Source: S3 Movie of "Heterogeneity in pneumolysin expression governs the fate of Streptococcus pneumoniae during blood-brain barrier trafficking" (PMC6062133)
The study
The authors infect human brain microvascular endothelial cells (hBMECs) with pneumococci and follow what becomes of the bacteria inside, asking how the pore-forming toxin pneumolysin and host defences such as autophagy and ubiquitination affect them.

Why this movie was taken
To follow single ubiquitin-marked bacteria, taken by the authors to be in the cytosol, over many hours. The hBMECs stably express GFP-LC3 (green, autophagosome marker) and mStrawberry-ubiquitin (red, labelled mStw-Ubq). The bacteria are wild type, stained before infection with the DNA dye DRAQ5 (white); the authors also measure this signal in the host nuclei. Four panels: merged (top left), ubiquitin (top right), LC3 (bottom left), DRAQ5 (bottom right). An arrowhead marks the position followed. Live laser scanning confocal imaging, one frame per 10 min; printed clock 0 to 550 min, with imaging begun at 6 h after infection. Scale bar 1.5 µm.

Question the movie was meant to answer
How do the ubiquitin, LC3 and bacterial signals at the marked position change, if at all, over time?

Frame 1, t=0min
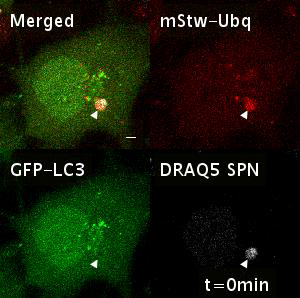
A brain microvascular endothelial cell, part of the blood-brain barrier lining, holds a pneumococcus in its cytoplasm beside the nucleus 6 h after infection, and has already tagged it with ubiquitin. In other work, pneumococci enter such cells in endocytic vacuoles, and pneumolysin can perforate the vacuole membrane. Exposed bacteria or damaged membrane are then ubiquitinated, and adaptor proteins can link that coat to LC3 on a growing autophagosome, which delivers its cargo to lysosomes. Proteasomes may offer another route for ubiquitinated proteins. The movie asks which fate follows for one marked bacterium.

Here mStrawberry-ubiquitin is concentrated on the compact DRAQ5-positive body, about 2 µm across, so probably one diplococcus or a tight pair. Its strong DRAQ5 signal says bacterial DNA is still held together, though not that the bacterium is alive. GFP-LC3 shows no clear enrichment there; it is diffuse through cytoplasm and nucleus, with puncta, probably autophagosomes, clustered by the nucleus a few micrometres away. The cell is therefore making LC3 structures without visibly enclosing this target; an earlier LC3 episode cannot be excluded. Ubiquitin alone does not prove cytosolic location, since it could coat a ruptured vacuole. The host nucleus carries faint DRAQ5, possibly dye transferred from bacteria, giving a baseline for later comparison.

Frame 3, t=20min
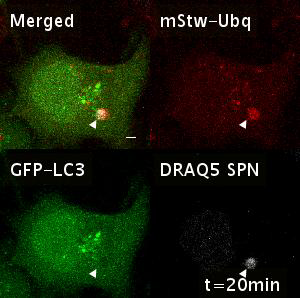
The host cell is changing shape while its ubiquitin-tagged pneumococcus stays intact and without an LC3 coat. Over 20 min the margin above the LC3 cluster draws back by several micrometres, first flattening and then forming a concave edge with an arm left extended at one side. This looks like actomyosin-driven retraction between remaining adhesions, as in a crawling cell. Pneumolysin damage is possible, but the cell retains its diffuse GFP-LC3, which argues against gross membrane rupture.

The bacterium shifts by about 1.5 µm, probably carried with the deforming cytoplasm, since pneumococci are non-motile. Its ubiquitin and DRAQ5 signals persist; the slightly weaker DRAQ5 is too small a change to call DNA loss. The LC3 puncta rearrange beside the nucleus but do not gather on the target, so ubiquitin has not triggered visible autophagic capture in this interval. Nuclear DRAQ5 stays faint.

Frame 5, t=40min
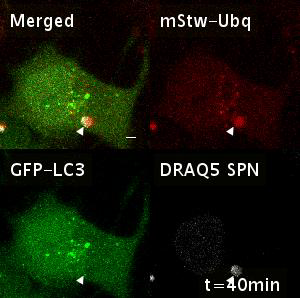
The host cell keeps retracting, and its ubiquitin-coated pneumococcus still escapes visible LC3 capture. The concave margin draws in further and the arm beside it thins to a strand, probably a retraction fibre held by a remaining adhesion. The nucleus shifts about 1 µm away from that arm, and the bacterium travels about 2.3 µm, roughly 1 µm of it along the side of the nucleus and without closing the gap to it. It therefore does not simply follow the nucleus; cytoplasmic flow or transport of a surrounding vacuole could carry it.

Ubiquitin holds its level, but DRAQ5 on the bacterium is now about a quarter below its 0 min value, having fallen fairly steadily. Early loss of DNA or dye is possible, although focus or bleaching could still explain a change this size. A slight offset between the two signals probably reflects movement between channel exposures or imperfect channel alignment rather than ubiquitin peeling off.

The LC3 puncta spread out near and over the nucleus, which fits ongoing vesicle trafficking, but none builds a ring around the target.

A body positive for both ubiquitin and DRAQ5 also lies by the neighbouring cell, so tagging is not unique to the marked bacterium. Nuclear DRAQ5 shows no clear rise.

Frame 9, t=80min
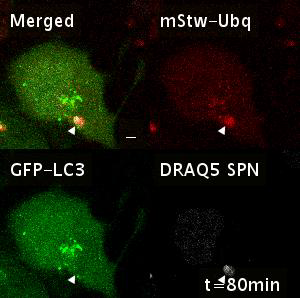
The host cell gathers its LC3 structures into a compact cluster beside the nucleus, but still does not wrap the ubiquitin-tagged pneumococcus. Scattered puncta draw together by 60-70 min, next to a nuclear edge that becomes flattened and indented. This is probably the centrosomal region, where dynein brings autophagosomes to meet lysosomes in other cells. Faint mStrawberry-ubiquitin overlaps the cluster, so it may hold other ubiquitinated cargo. Autophagy therefore looks active a few micrometres from the bacterium, which gains no LC3 ring.

The bacterium keeps its ubiquitin at the starting level, while its DRAQ5 at 80 min is about 30% lower than at 0 min. A gain or focus change should have dimmed both signals, so slow loss of DNA or dye before any LC3 coat is now a real possibility; bleaching of DRAQ5 alone would look similar.

The cell also pulls in its side on the bacterium's side of the nucleus and rounds up. Its arm thins sharply after 60 min to a fine fibre, consistent with continued contraction against a remaining adhesion. Nuclear DRAQ5 does not rise, so no released dye is seen collecting there.

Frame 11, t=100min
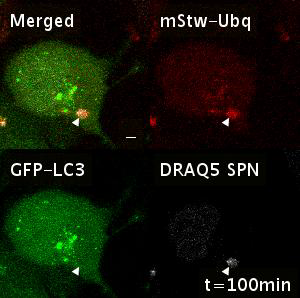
The marked pneumococcus keeps losing DRAQ5 while it remains ubiquitinated and without an LC3 coat. By 100 min the dye signal is a little over half its starting level, whereas ubiquitin is unchanged, so a focus shift is a poor explanation. DNA breakdown or leakage of dye from a damaged bacterium fits, and if so it is happening without visible autophagic capture; selective bleaching of DRAQ5 remains possible.

A smaller ubiquitinated object lies beside the bacterium at 90 min and close to an LC3 punctum at 100 min, with no DRAQ5 signal. Small ubiquitin spots were also present there at 0 and 70 min. They are probably ubiquitinated host protein or damaged membrane, perhaps from a ruptured vacuole; neither shedding from the bacterium nor delivery to LC3 membrane is shown.

The perinuclear LC3 cluster loosens into a few larger puncta, consistent with autophagosomes clumping or fusing. The cell rounds further, drawing its broad extension beyond the bacterium into a narrow tail, and the bacterium shifts about 1 µm. Nuclear DRAQ5 stays faint.

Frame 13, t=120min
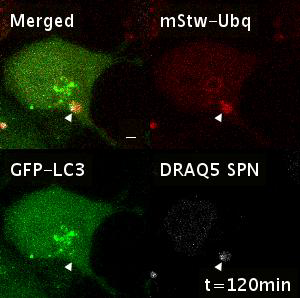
The host cell contracts around its edges while the ubiquitin-tagged pneumococcus stays outside any visible LC3 coat and goes on losing DRAQ5. The margin beyond the bacterium bows inward between two tapering arms, as expected of cortical tension pulling between adhesions, and the bacterium moves about 1.2 µm with the narrowing cytoplasm.

Its DRAQ5 is now about half the starting level, and the stained core has narrowed from roughly 1.3 to 0.9 µm, while the ubiquitin-positive body keeps its size and brightness. This pairing suggests that DNA is breaking down or dye is leaving inside a persistent ubiquitinated shell. Intracellular proteolysis, autolysin or another host activity could be the cause; none is reported here. Nuclear DRAQ5 remains faint, so any freed dye is too little, or too dispersed, to brighten the host chromatin.

In the perinuclear LC3 cluster, puncta join into short arcs, and by 120 min a faint ubiquitin ring about 2 µm across appears among them without DRAQ5. It could be a damaged endosome or vacuole membrane being tagged for autophagy, but it is clear in only one frame. The small ubiquitin object beside the bacterium gains no lasting overlap with LC3.

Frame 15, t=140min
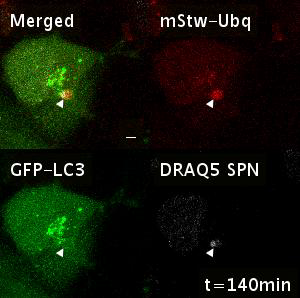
The host cell switches from retracting to spreading, while its marked pneumococcus stays ubiquitinated. At 130 min the margin is still concave with a tapering tail, but by 140 min a broad sheet reaches about 6 µm beyond the bacterium and replaces the tail. The sheet's weak GFP-LC3 suggests thin cytoplasm, probably a lamella pushed out by Rac- and Arp2/3-driven actin assembly. Such spreading argues for a living, crawling cell rather than one collapsing from toxin damage.

The nucleus, LC3 cluster and bacterium shift together away from the new sheet, the bacterium by about 2.3 µm. It comes closer to both nucleus and cluster, and LC3 puncta now touch one side of it without forming a ring, so this is contact rather than proven capture.

Its DRAQ5 has fallen to about 40% of the starting level and fills a core of about 0.85 µm, uneven and brightest on one side, inside a ubiquitin body of almost unchanged size. The steady fall since the start makes partial loss of DNA or dye more likely than a tilted pair, and it has happened before any LC3 coat is visible.

The ubiquitin ring did not persist, leaving only a faint patch, so membrane tagging there remains unproven. Nuclear DRAQ5 stays faint.

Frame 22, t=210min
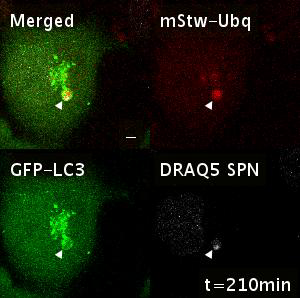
The host cell now builds an LC3 coat on the marked pneumococcus, about three hours after it was first seen ubiquitinated. At 140-160 min LC3 puncta touch the bacterium's nuclear side and start to arc along it. By 180-190 min GFP-LC3 forms a thin rim around a dimmer centre, and by 210 min a brighter envelope about 2 µm wide, still joined to the perinuclear cluster. Its persistence and match to the ubiquitin-positive body argue against chance overlap, though a complete, closed autophagosome is not resolved.

Ubiquitin adaptors such as p62 or NDP52 probably recruited this membrane, helped by the bacterium's arrival beside the cluster; LC3 attachment directly to a damaged vacuole is an alternative. In mouse fibroblasts pneumolysin is needed for p62 and ubiquitin to reach such single-membrane LC3 vacuoles (PMC6957511).

The coat closes around a bacterium that had already lost more than half its DRAQ5. The dye now stops falling clearly and stays near 40% of the start as a small core on one side of the ubiquitin body, so the coat brings no visible acceleration of loss.

Faint ubiquitin patches recur in the LC3 cluster, strengthening the case for other cargo there. At 170 min the neighbouring cell briefly shows ubiquitin-positive bodies with bright LC3 beside a nucleus about three times brighter in DRAQ5 than this one, so neither the coating nor nuclear dye is peculiar to one cell. The cell stays broadly spread, and its own nuclear DRAQ5 shows no clear rise.

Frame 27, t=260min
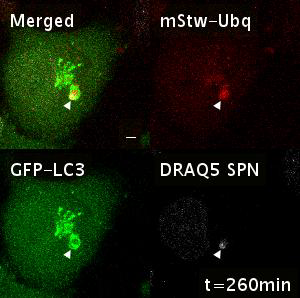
The host cell strengthens the LC3 rim around its marked pneumococcus into a clear ring. The hollow outline first seen at 180-190 min persists through 230 min, and by 260 min it is bright and nearly continuous, roughly 2 µm across, with mStrawberry-ubiquitin inside. This strengthens the case for capture, probably as autophagic membrane extends around the ubiquitinated cargo or more LC3 is lipidated on it. One optical plane cannot show that the ring is sealed or separate an autophagosome from an LC3-coated damaged vacuole.

The bacterium's DRAQ5 holds at a little under half its starting level and its ubiquitin is unchanged, so more than an hour of coating has brought no further visible breakdown; the loss seen earlier came before the coat. Lysosome fusion is not reported directly here: mStrawberry tolerates acid, and LC3 on the cytosolic face would stay fluorescent.

The ring stays beside the perinuclear LC3 cluster as the cell fills in a concave margin with a new lamella, so the coat moves with its cargo. DRAQ5 in this cell's nucleus does not rise, although a neighbouring nucleus at the edge of view begins to look brighter by 260 min.

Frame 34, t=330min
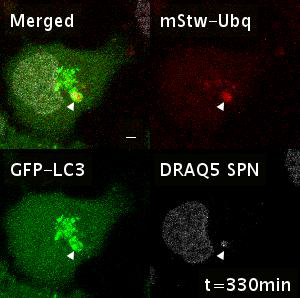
The host nucleus starts to take up DRAQ5, while the marked pneumococcus loses a further, smaller share of its own inside the LC3 coat. Nuclear DRAQ5 is flat to 300 min, rises at 310 min and is nearly three times its baseline by 330 min. A neighbouring nucleus was already brightening from about 240-260 min, so uptake differs from cell to cell. The bacterial signal, steady to about 290 min, drops to about one third of its starting value at 310-330 min.

DRAQ5 can cross membranes and bind host chromatin, so dye freed from lysing bacteria is one explanation. This bacterium is unlikely to be the main source: it lost most of its dye more than two hours earlier without the nucleus brightening, and the gain summed over the nucleus in this plane is tens of times the loss seen here. Other bacteria or dye held elsewhere in the cell probably contribute.

The LC3 ring remains hollow to about 300 min, then becomes smaller and more filled within ten minutes, just as bacterial DRAQ5 steps down and the cell begins to contract. The optical plane may now graze the coat, or the cargo may be shrinking. Ubiquitin persists at the same level, so neither change proves lysosomal delivery.

By 330 min the cell has drawn in its margins on the bacterium's side, leaving a tapered arm, so it has resumed retraction.

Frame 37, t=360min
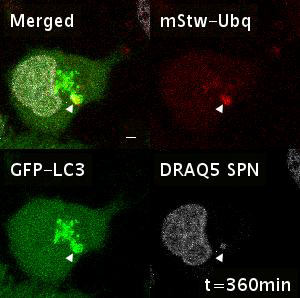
The host nucleus goes on gaining DRAQ5 steadily, while the captured pneumococcus is down to a faint speck with its ubiquitin and LC3 coats in place. Nuclear DRAQ5 reaches about five times its level before the rise, and its chromatin texture sharpens, as expected if dye is binding host DNA. The bacterial signal falls only slightly further, to about a quarter of its 0 min level at 350-360 min. mStrawberry-ubiquitin stays bright at the same spot, so a focus shift alone is a weak explanation for the accumulated loss.

Lysosomal enzymes, the bacterium's own autolysin or earlier damage before coating could be responsible; none is shown. The nuclear gain looks far too large for one bacterium, and the neighbouring nucleus keeps brightening too, so other lysing bacteria probably contribute, although dye crowded in a bacterium may be quenched.

The LC3 coat is now a compact, filled body of about 1.5 µm, perhaps tightening around a shrinking remnant or cut near its edge by the optical plane. The cell continues retracting, thinning its arm to a narrow tail.

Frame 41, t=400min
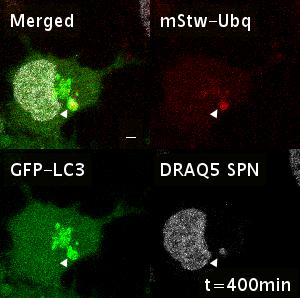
The captured pneumococcus regains some DRAQ5 inside its LC3 coat as the host nucleus continues to brighten. From 360 to 400 min the signal on the remnant rises by almost half, to about 40% of its 0 min level, and the nucleus gains about a third to reach its highest level so far. Both could be taking up dye from the same pool in the cell, in which case some bacterial DNA must remain to bind it; a small focus change at the remnant could add to this. Bacterial DRAQ5 is therefore no longer a simple measure of how much DNA is left. Continued nuclear gain while the remnant also gains strengthens the case that the dye comes from elsewhere.

Ubiquitin on the remnant becomes a little rounder and more compact by 400 min but stays nearly as bright, so the tag is retained. LC3 again shows a hint of a hollow centre at 390 min, arguing against irreversible collapse of the coat.

The cell pulls in its margin near the bacterium, opening a gap beside the neighbouring cell, while a new thin projection appears on the far side of the nucleus: it is still remodelling its adhesions.

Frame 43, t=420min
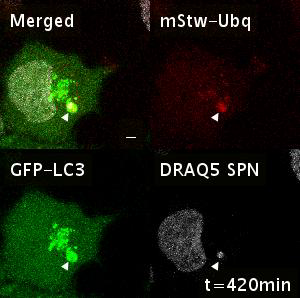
The host nucleus loses DRAQ5 quickly, while the captured pneumococcus reaches its brightest DRAQ5 since it was coated. Nuclear signal falls by more than a third between 400 and 420 min with little change in nuclear area. The remnant climbs to about twice its 350-360 min level, still a compact body coinciding with mStrawberry-ubiquitin. A neighbouring nucleus also brightens, so uniform bleaching or a detector change cannot explain the nuclear fall. Dye is probably leaving this cell's chromatin, by export or dilution, while the small remnant lags; a tilt of the cell as it changes shape could contribute.

The remnant's recovery shows that some bacterial DNA or dye-binding material survives inside the coat, and that the 360 min low overstated its loss.

Ubiquitin turns less round, with a faint extension toward a small neighbouring LC3 punctum. This could be tagged membrane or material on a touching vesicle, but it shows in one frame only. LC3 again looks filled, so the hint of a hollow centre was not stable.

The cell broadens its margin on the far side of the nucleus, absorbing the thin projection, while the opposite arm shortens. The nucleus shifts slightly toward the spreading side, as in a cell repolarising its crawling.

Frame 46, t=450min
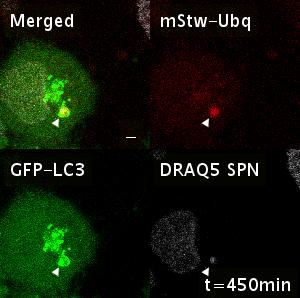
The cell lets go of its last arm and rounds into a smooth, convex outline, while the pneumococcal remnant stays ubiquitinated inside its LC3 coat. The arm draws in by about 2.5 µm, mostly by 430-440 min, as expected when its adhesion releases under contractile tension. The concave margin near the bacterium also fills in, and the nucleus, LC3 cluster and remnant shift together away from the lost arm. A ubiquitin-positive speck near the arm's tip ends up well outside the cell; it may be left-behind membrane or belong to a neighbour.

DRAQ5 falls by nearly half on the remnant and by more than half in the host nucleus between 420 and 450 min, while a neighbouring nucleus stays bright. That argues against uniform bleaching. The parallel fall fits dye leaving this cell as a whole, though rounding may also be moving its contents relative to the optical plane, so renewed loss of bacterial DNA is unproven. Ubiquitin becomes compact again, without its earlier extension, and LC3 once more shows a brighter rim around it at 450 min. The coat therefore still surrounds tagged material.

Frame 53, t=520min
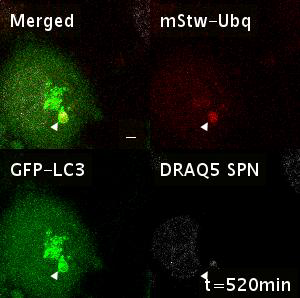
The cell keeps the pneumococcal remnant inside its LC3 coat, more than five hours after that coat formed around it, with no sign of final clearance. GFP-LC3 shows a hollow rim at 460-470 min, then looks more filled, and stays joined to the perinuclear cluster by a short neck. This is probably a touching vesicle or continuous membrane, which one plane cannot separate.

A faint DRAQ5 speck persists at roughly a fifth of its starting level, and mStrawberry-ubiquitin still marks the remnant. The host nucleus settles back to the level it had before its rise. The neighbouring nucleus now fades too, but later than this one. Staggered falls in the two cells, with this one stopping at its old baseline, fit dye coming off chromatin cell by cell better than shared bleaching or focus drift. The remnant's late dimming may therefore be dye loss as well, without further digestion.

The cell stays rounded until about 510 min, then straightens its margin and pushes out a short projection on the remnant's side by 520 min, probably starting new spreading. Its retained diffuse GFP-LC3 still argues against gross membrane rupture.

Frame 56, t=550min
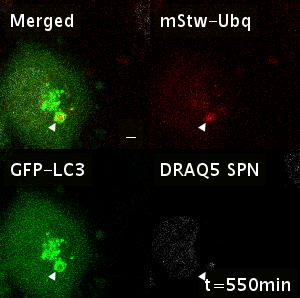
The cell ends the recording with the pneumococcal remnant still held inside a distinct LC3 ring, about 2 µm across, with mStrawberry-ubiquitin concentrated in its centre and a faint DRAQ5 speck at about a sixth of the starting level or less. The ring sharpens from 530 min and is clearest at 550 min, nearly as wide as at 260 min, so my suggestion that the coat tightened around a shrinking remnant now looks less likely than a changing optical plane. The host has tagged this bacterium and later coated it, and the bacterium has lost most of its stained DNA, much of it before the coat, but clearance is not visibly finished. Stalled lysosome fusion or resistant bacterial material could explain that; neither is shown.

A small LC3 punctum with ubiquitin lies about 2 µm from the ring at 540-550 min, perhaps other tagged cargo.

The projection is withdrawn by 540 min, so it was not the start of sustained spreading. Faint LC3-bearing blobs outside the margin at 550 min may be blebs, retraction remnants or out-of-plane protrusions. Nuclear DRAQ5 stays dim without a clear new trend.

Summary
Brain endothelial cells can tag exposed pneumococci or ruptured vacuoles with ubiquitin; clearance can then run through autophagy or through a proteasome-dependent route without it (reviewed in PMC7669544). Here the host cell held a ubiquitin-positive, DRAQ5-positive pneumococcus from 0 min and for about three hours left it without a visible LC3 coat. During that time the bacterium lost more than half its DRAQ5, falling to about half by 110-130 min and about 40% by 140-160 min, while ubiquitin did not change. The cell meanwhile gathered LC3 puncta beside the nucleus, retracted, then spread again at 140 min. The bacterium came to touch the LC3 cluster at 140-160 min, had a hollow LC3 rim by 180-190 min and a bright ring by 260 min. Its DRAQ5 then held near 40-50% until about 290 min, dipped to about a quarter at 350-360 min, recovered to about half at 410-420 min, and ended near a tenth to a sixth. The host nucleus gained DRAQ5 only from 310 min, peaked at 400 min and returned to its earlier level by about 490 min. At 550 min the ring, ubiquitin and a faint DRAQ5 speck remained, so clearance was not visibly complete.

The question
The movie answers partly. The order for this one bacterium is ubiquitin first (present at 0 min), then loss of more than half the DRAQ5 (0-160 min), then LC3 (180-260 min), with smaller, reversible DRAQ5 changes afterward. Ubiquitin persists throughout, only about a tenth dimmer at the end, and still fills the LC3 ring at 550 min. Tagging therefore did not exclude later LC3 association, and LC3 coating was not needed for the first large DRAQ5 loss. A companion movie supports this: a ubiquitinated bacterium there loses about half its DRAQ5 in 100 min and most by 240 min with no LC3 coat, while another bacterium in the same field stays bright, which argues against bleaching.

The meaning is less certain. DRAQ5 after 310 min follows dye moving in the cell as well as bacterial DNA. One plane cannot distinguish a sealed autophagosome from an LC3-coated damaged vacuole, and no lysosome marker is present. Bacterial killing and the parts played by autophagy, proteasomes or pneumolysin are not tested.

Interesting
1. The bacterium lost most of its DRAQ5 before any LC3 coat formed, and coating began only after it met the perinuclear LC3 cluster. LC3 may have wrapped an already damaged bacterium. The order is well supported, the cause is not. Track many tagged bacteria with a viability reporter and p62 or NDP52, with and without proteasome, autophagy or dynein inhibition.

2. Ubiquitin and an LC3 ring lasted about six hours after coating began. Lysosome fusion may have stalled, or LC3 may sit on a damaged vacuole; a subset of pneumococci is reported to stay long in non-acidified autophagosomes (PMC7669544). Persistence is well supported, its cause is not. Add LAMP1 and an acid-sensitive LC3 reporter, use correlative electron microscopy, and compare ATG16L1 mutants that separate canonical autophagy from single-membrane LC3 attachment.

3. DRAQ5 rose several-fold in this nucleus and a neighbouring one, then fell, with the two cells out of step: the neighbour began about an hour earlier and faded later. The summed gain far exceeds this bacterium's loss, which mostly came more than two hours before. Dye from many bacteria that later leaves each cell fits best, so shared focus drift is unlikely, but the source is a guess. Image z-stacks with a DRAQ5-independent nuclear marker, using uninfected cells and cells carrying autolysin-deficient bacteria as controls.

